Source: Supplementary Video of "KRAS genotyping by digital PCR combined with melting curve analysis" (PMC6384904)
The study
The authors combine digital PCR, in which a diluted DNA sample is split among many tiny wells, with melting curve analysis in each well, and test whether this can distinguish variants of the human cancer gene KRAS.

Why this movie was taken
It shows the melting step on a chip with 20,000 wells; no cells are filmed. The text cites it with the test on a mixture of wild-type and G12D-mutant KRAS DNA (prepared from plasmids). Each well was meant to receive one copy or none, and asymmetric PCR was finished before filming. Wells contain molecular beacon probes for both sequences, carrying the same dye (FAM, shown in grey) and a quencher; a probe fluoresces strongly when bound to its target and weakly when free. Single panel, fluorescence microscopy on a thermal stage. The label at lower left gives the temperature setting, 50.0 to 85.0 °C, raised at 3.0 °C/min according to the methods. No clock or scale bar; the illuminated spot was about 1 cm × 1 cm.

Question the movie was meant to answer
How does the fluorescence of individual wells behave as the chip is heated, and does it differ between wells?

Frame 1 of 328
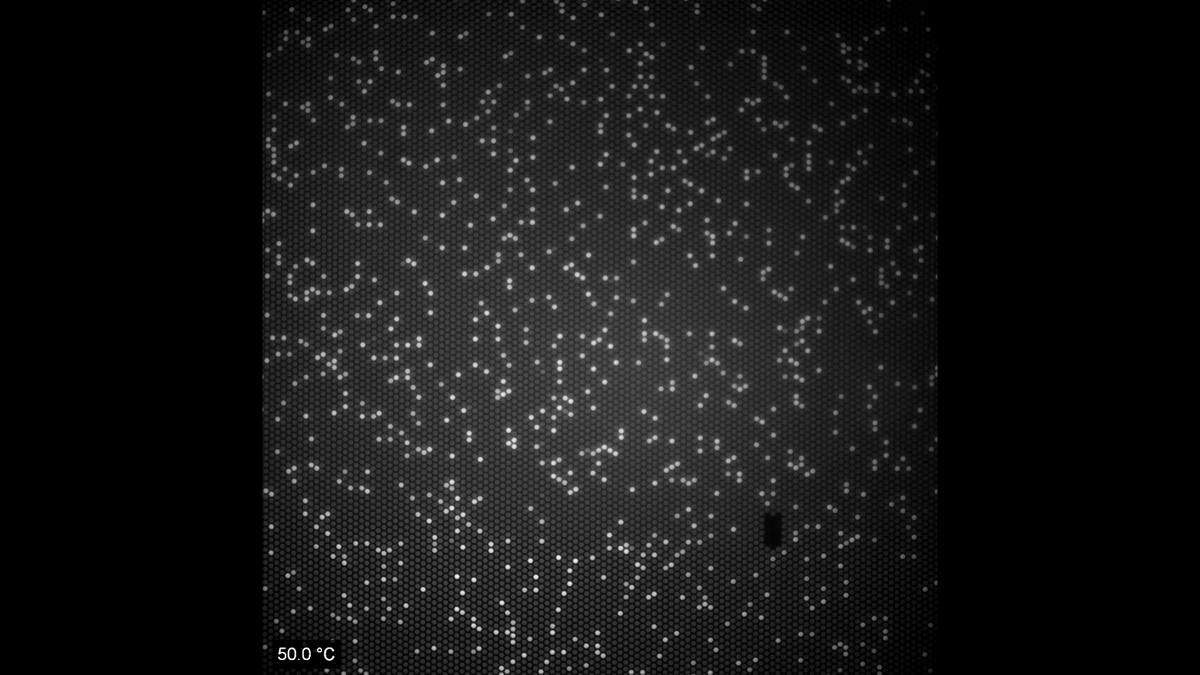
Each well is a tiny, separate reaction. A well that received one KRAS template has already copied it by asymmetric PCR, which makes one strand in excess and so leaves single-stranded target for the molecular beacons. A free beacon folds into a hairpin that holds FAM next to its quencher; binding to target opens it and separates the two. The wild-type and G12D targets differ by a single base, and both beacons carry FAM, so brightness alone is a poor guide to genotype. Heating should reveal it instead, because each beacon-target duplex comes apart at a temperature set by its sequence and by any mismatch.

At 50.0 °C, before the ramp, beacons are probably bound to product in the small, scattered minority of bright wells, which fits template being diluted to one copy or none. Clusters of bright neighbours can arise by chance. The many dim wells most likely had no template, or failed to amplify, and their faint glow is what incompletely quenched closed beacons would give, plus background. Bright wells do not fall into two obvious classes: their intensities vary, but product yield could cause this, and uneven illumination adds to it across the chip. Wild-type and mutant wells therefore cannot yet be told apart.

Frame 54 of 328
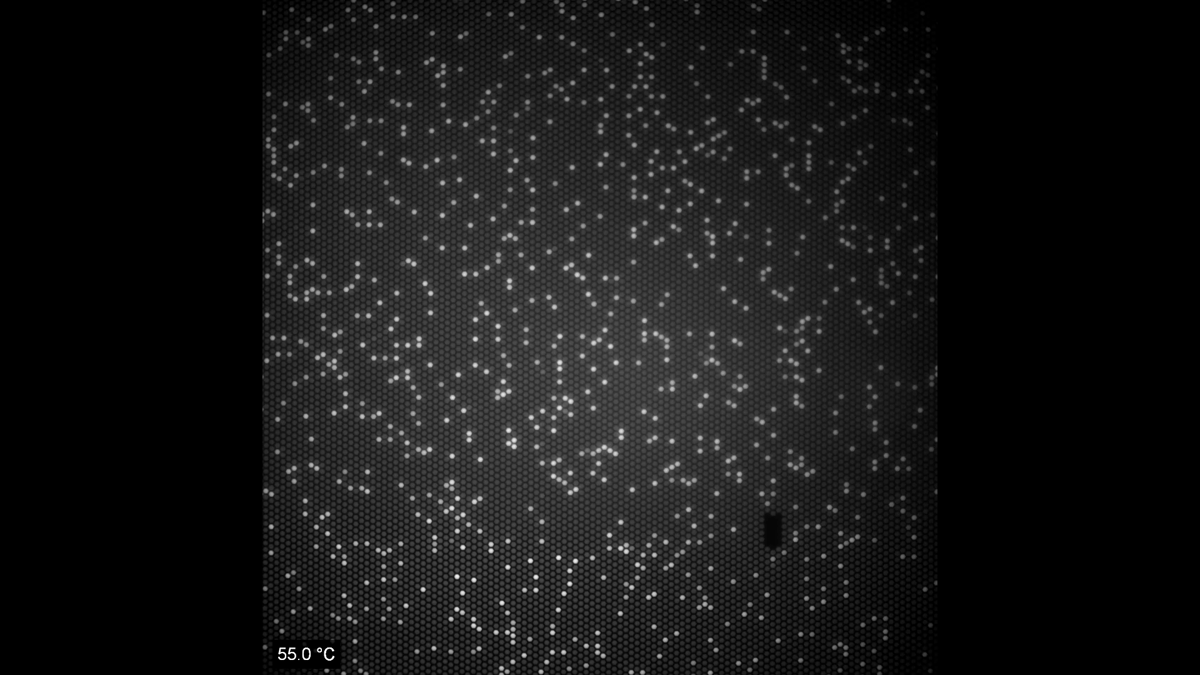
The beacon-target duplexes are holding through the first 5 °C of heating. The same scattered wells stay bright from 50.0 to 55.0 °C, none drops to the level of its dim neighbours, and no dim well lights up. If most of the bound beacons in a well had let go, they would have been free to fold back into quenched hairpins and that well would have faded. Neither genotype has therefore reached its main melting transition. Any dimming is slight and shared across the bright wells, so it does not separate them into groups; FAM's usual loss of brightness with warming could explain it as well as a little early dissociation.

The dim wells staying dim suggests that their free beacons are still mostly closed, since opening of the hairpin stems by heat would raise their glow. A few wells of intermediate brightness also keep their rank, which fits differences in product yield, though a mismatched duplex is not excluded.

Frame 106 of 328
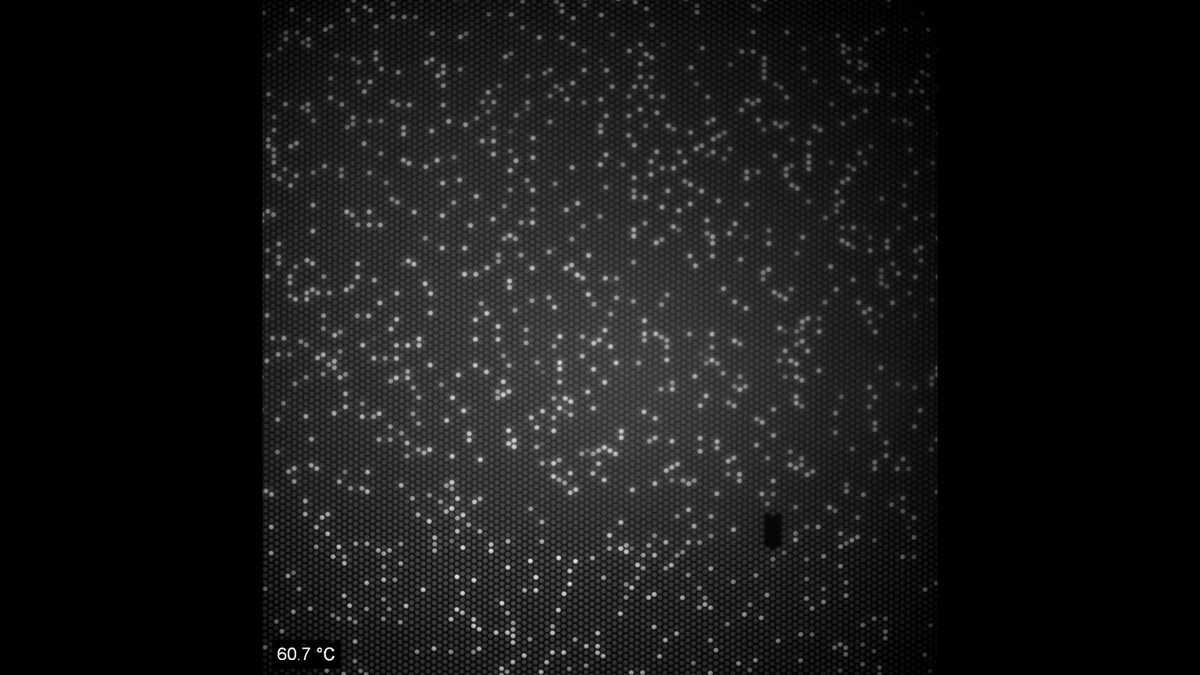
Most beacons are still bound to KRAS product at 60.7 °C, but their hold is starting to loosen, and not equally in all wells. The same scattered wells stand out as at 55.0 °C and none has dropped to the level of its dim neighbours, yet the bright wells have faded gradually and have now lost about a fifth of their extra glow since the start. Duplexes melt over a range of temperatures, so the foot of the transition would look like this: a small share of beacons lets go and folds back into quenched hairpins. FAM's loss of brightness with heat, or bleaching, may add to the decline.

The wells are beginning to part into two groups by how much they have faded: one keeps roughly 85% of its extra glow, the other roughly 77%, with a little overlap between them. Dye effects should act alike on neighbouring wells, so the divergence suggests that one kind of duplex is less stable and has started to melt first. The dim wells have brightened by only about 2%, so their free beacons are probably still mostly closed.

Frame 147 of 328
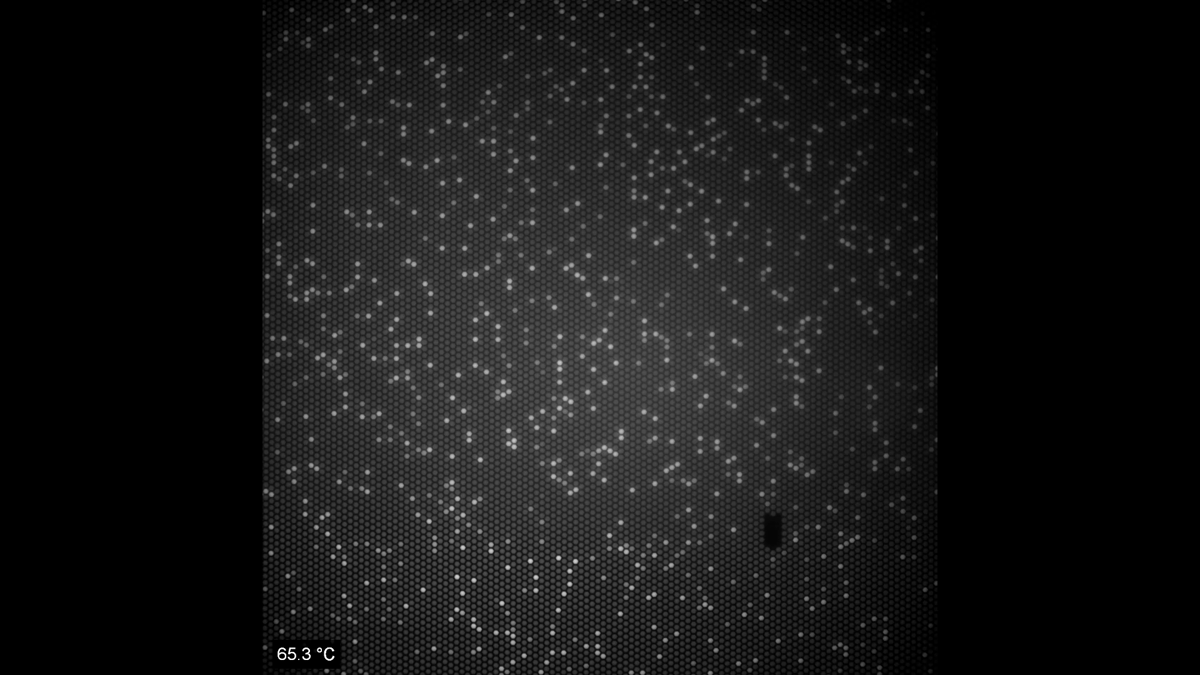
Beacons are now letting go of KRAS product in growing numbers, and they do so at two different rates. Between 60.7 and 65.3 °C the positive wells separate into two clear groups with few in between: roughly a third have lost about half of their original extra glow and turn visibly dull, while roughly two thirds still keep about 70% and stay bright. Dull and bright wells lie intermingled, often side by side, so heating or lighting of different parts of the chip does not explain the split. The less stable group is now fading at about its fastest, close to 65 °C.

Product yield does not explain it either. Wells that began equally bright fall into both groups, and within a group the fraction lost hardly depends on starting brightness. A duplex's melting temperature, by contrast, depends mainly on its sequence and on any mismatch, so the two groups probably are the two KRAS genotypes in the mixture. The movie does not say which is wild-type and which G12D. A few wells fall between the groups and could hold both templates, since random loading sometimes puts two copies in one well. The dim wells brighten by about 2% meanwhile, which bleaching or heat-dimming of FAM alone would not produce.

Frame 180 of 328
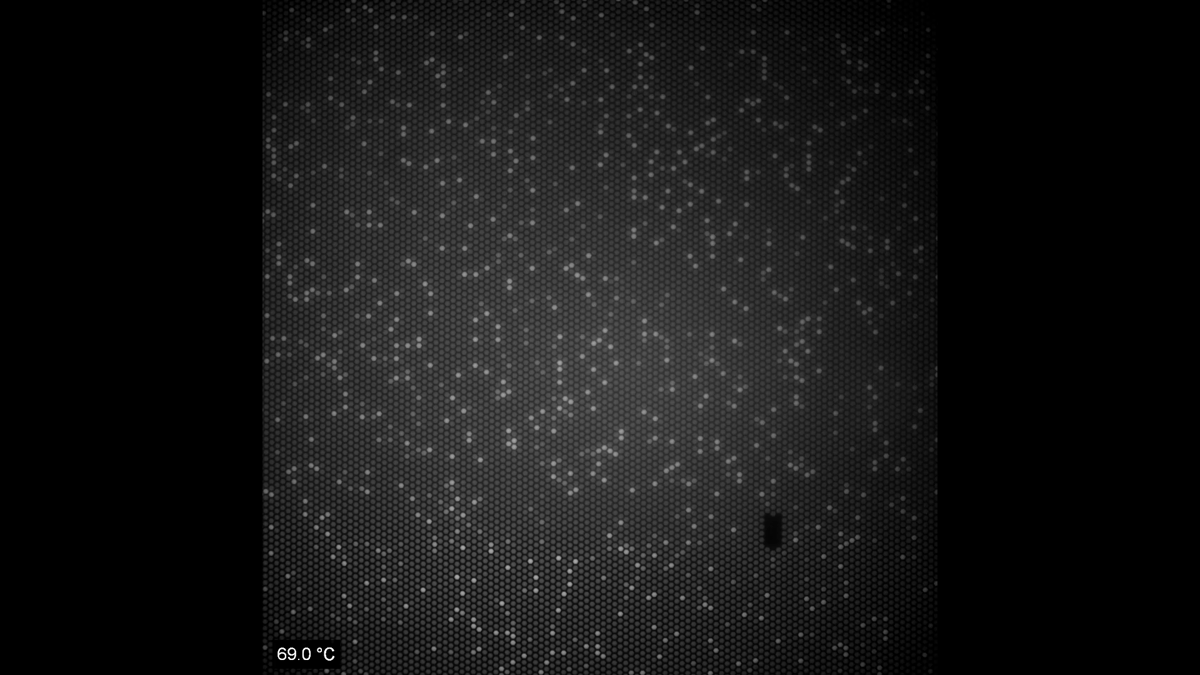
Beacons continue to release KRAS product in both groups of wells, and the more stable group now enters its steepest fall. From 65.3 to 69.0 °C the early-melting wells drop from about half to under a third of their original extra glow, and their loss is already slowing. The late-melting wells drop from about 70% to 50%, fading fastest near 68.5 °C. The two transitions are therefore about 3 °C apart, the kind of difference that different probe-target pairs, or a single mismatch, can give.

Each well holds many beacon-target duplexes, so its smooth fading reports a growing unbound fraction across the population, not one release event. The groups are now easiest to tell apart by eye: late-melting wells still shine about twice as brightly as their dim neighbours, whereas early-melting wells exceed them by only about half. The dim wells brighten by a further 2% or so, so bleaching or heat-dimming of FAM is not what closes the gap.

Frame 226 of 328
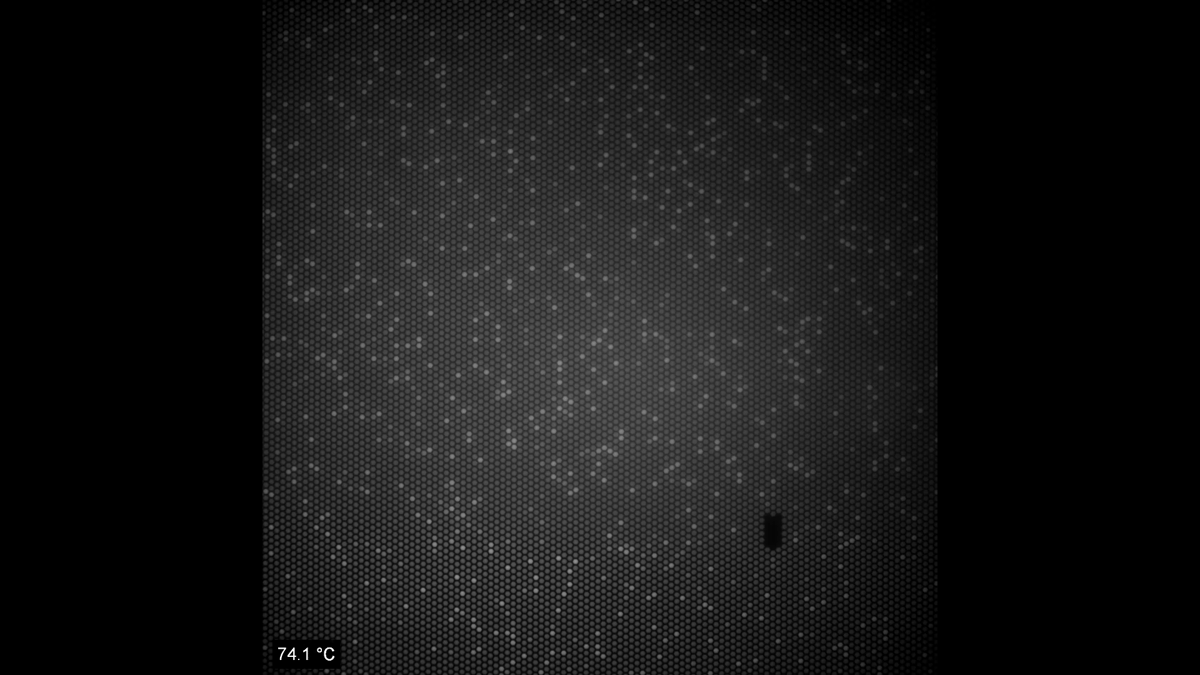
Most beacons in both groups of positive wells have probably now released their KRAS product, the less stable group first. From 69.0 to 74.1 °C the early-melting wells fall from under 30% to about 20% of their original extra glow, and their fading eases above about 71 °C. The late-melting wells fall from about 50% to 30% and ease about 2 °C later, as expected in the upper part of a second, more stable transition.

The dim wells brighten by about 4 to 5%, faster than before. Dye dimming or bleaching alone would not do that; heat beginning to open the stems of free hairpins could, though a rise in background or lamp output is also possible.

Both groups can still be picked out: early-melting wells exceed their dim neighbours by about a third, late-melting wells by about two thirds. Once every beacon is free, wells with and without product should glow alike, so some duplex may persist, especially in the late-melting wells. FAM on beacons cut by polymerase would also outlast heating. Such cutting has been reported for molecular beacons (cited in PMC3084284), but a later digital PCR melting study of KRAS using the same kind of chip describes its beacons as not degraded (PMC12515721), so this is only a guess.

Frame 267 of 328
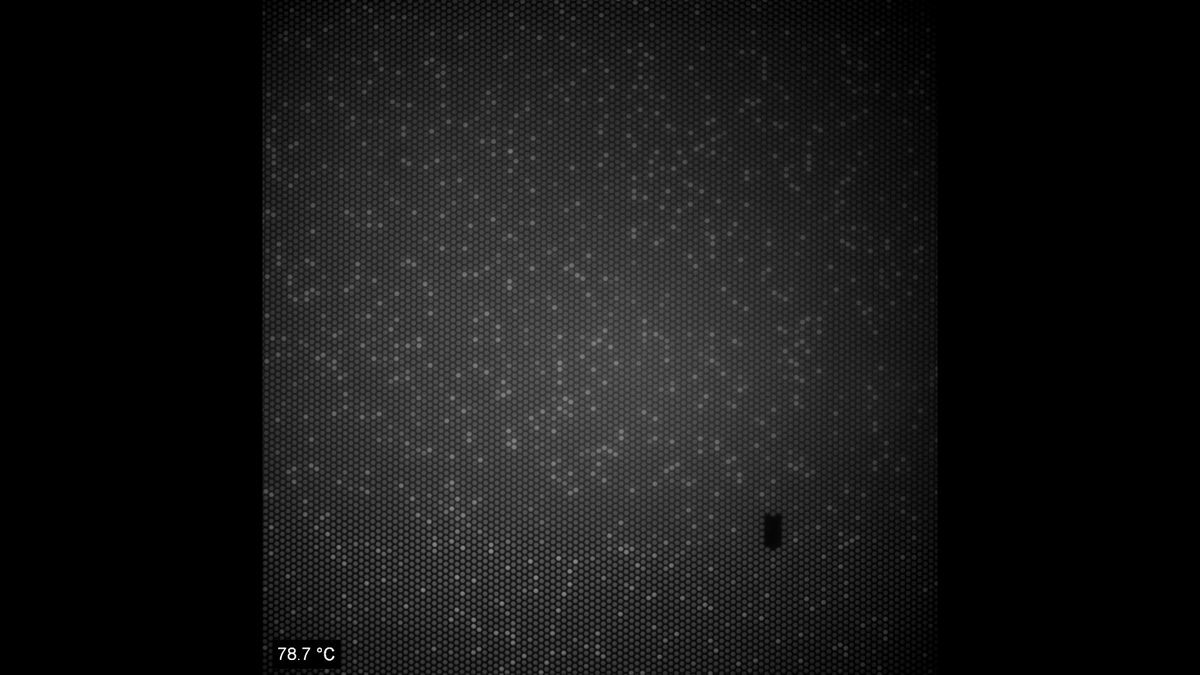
The beacon-target duplexes have probably almost finished melting. Between 74.1 and 78.7 °C the early-melting wells keep almost all of their small remaining excess, while the late-melting wells lose a little more, from about 32% to 28% of their original extra glow, as the tail of the more stable transition would. No third, later-melting group appears.

This nearly flat stretch suggests that most of the leftover contrast is not ordinary duplex, which should have kept separating over nearly 5 °C. A glow that heat cannot remove fits better, for instance FAM on cut beacons, but the movie cannot show cutting directly and a very stable duplex is not excluded.

The dim wells brighten by about another 4%, so part of the shrinking contrast comes from their rise. More hairpin stems opening would do this, although background or lamp drift could add to it. The remnant still differs between the groups, about a quarter above dim neighbours in the early-melting wells and about half in the late-melting ones.

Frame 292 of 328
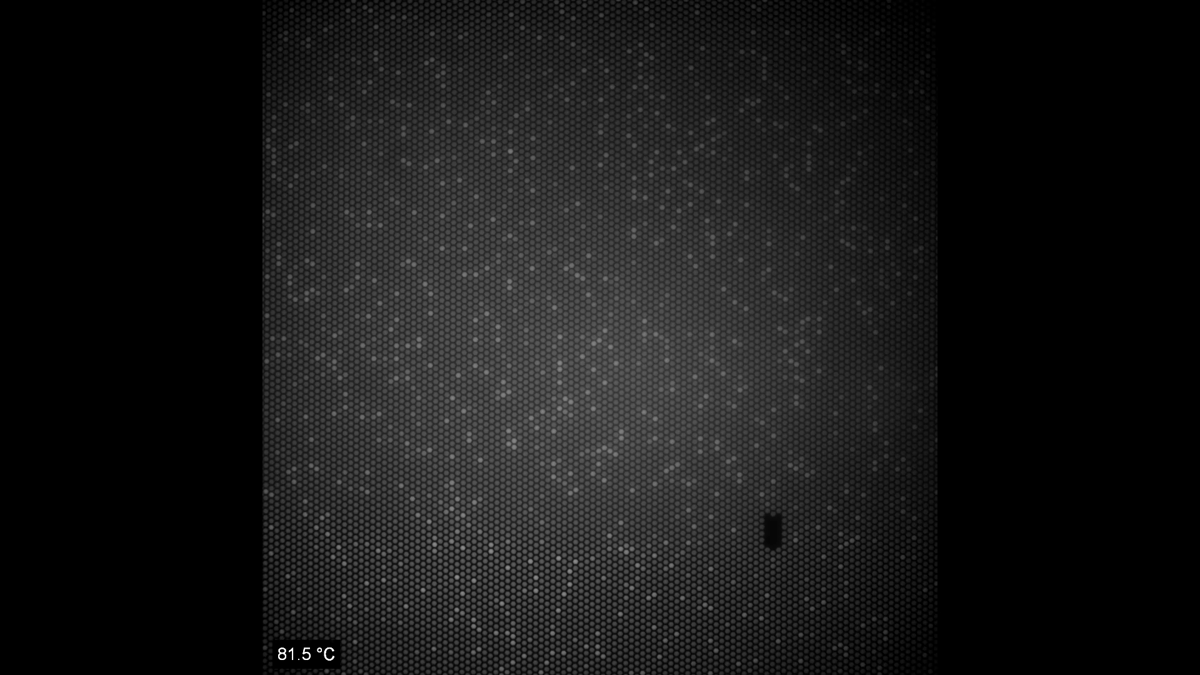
The beacons show little further release between 78.7 and 81.5 °C: the same formerly bright wells stay faintly visible, none drops out, and both groups keep nearly the same excess. Together with the previous stretch, the near-plateau now spans more than 7 °C, so the beacons have probably released almost all the KRAS product they will release.

A remnant of ordinary duplex should have shrunk much more with heat, so the persistent contrast again fits a glow that no longer depends on binding, though its source remains a guess. The dim wells keep brightening, by 2 to 3%, which suggests that free hairpins are still opening, against FAM's own tendency to dim with heat, unless background or lamp output is rising. No late-melting third group has appeared. The early- and late-melting wells still differ in how much glow they keep, but this range adds no new melting difference between them.

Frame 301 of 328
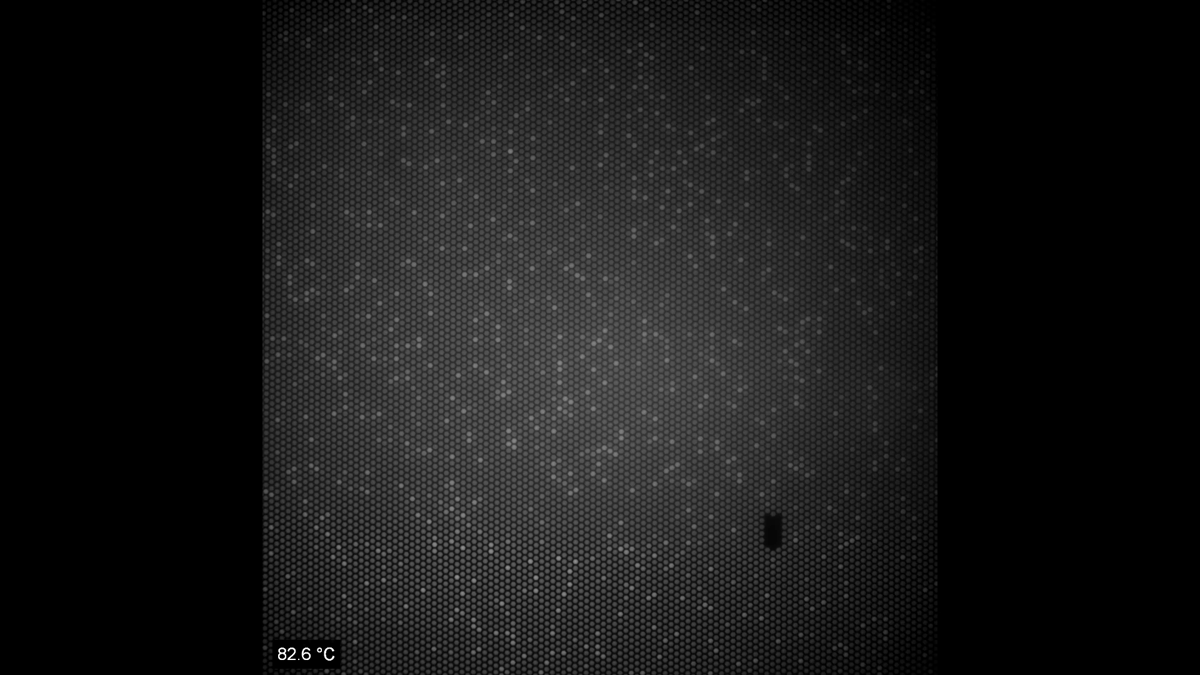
The beacons show no clear change in binding between 81.5 and 82.6 °C: the same wells remain faintly brighter than their neighbours and none drops out or newly lights up. The dim wells rise by only 1 or 2%, too little over so short a stretch to interpret. This extends the near-plateau to about 8.5 °C, so any signal still sensitive to beacon-target melting is probably very small in both groups of wells.

The plateau says nothing about the rest of the KRAS product. Asymmetric PCR usually leaves some full-length double-stranded DNA beside the excess single strand, and such longer duplexes often melt in the 80s. Here, though, the strands could separate unseen, because FAM sits on the beacons and the beacons are probably too hot to bind newly freed target. The lasting contrast could still be FAM on cut beacons, but this interval adds no direct test of that guess and no new melting difference between the groups.

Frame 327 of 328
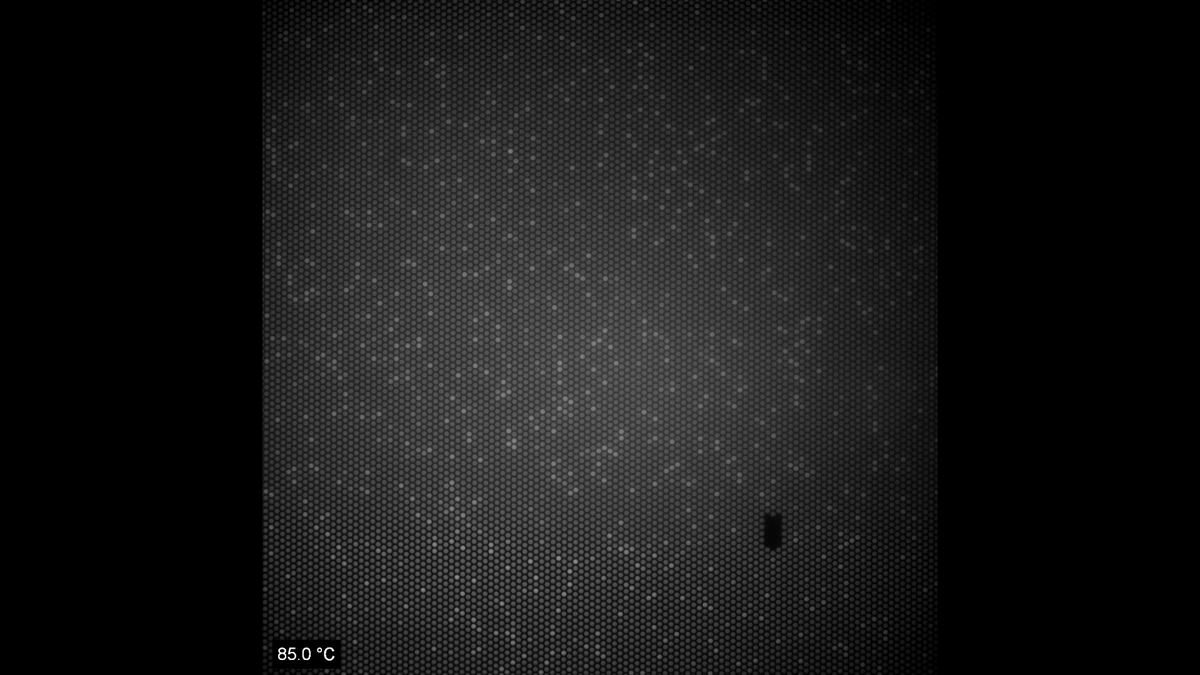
The beacons end the ramp with no further clear change in binding. From 82.6 to 85.0 °C the same wells stay faintly brighter than their neighbours and none drops out, while the dim wells rise by about 2%. The near-plateau now spans nearly 11 °C, so beacon-target melting is probably complete, or almost so, in both groups. The persistent contrast could be FAM on cut beacons, but cooling the chip would be a better test: intact beacons should rebind product and brighten again, whereas cut ones should not.

Over the whole ramp, positive wells lost about three quarters or more of their extra glow, mainly between about 60 and 73 °C, while wells without product brightened by about a quarter, possibly because free hairpins opened. The positive wells split into two groups that melted about 3 °C apart, steepest near 65 and 68.5 °C, in a ratio of roughly one to two. That matches a mixture of two KRAS genotypes and does not depend on product yield. Which group is wild-type and which is G12D would have to come from chips loaded with a single genotype.

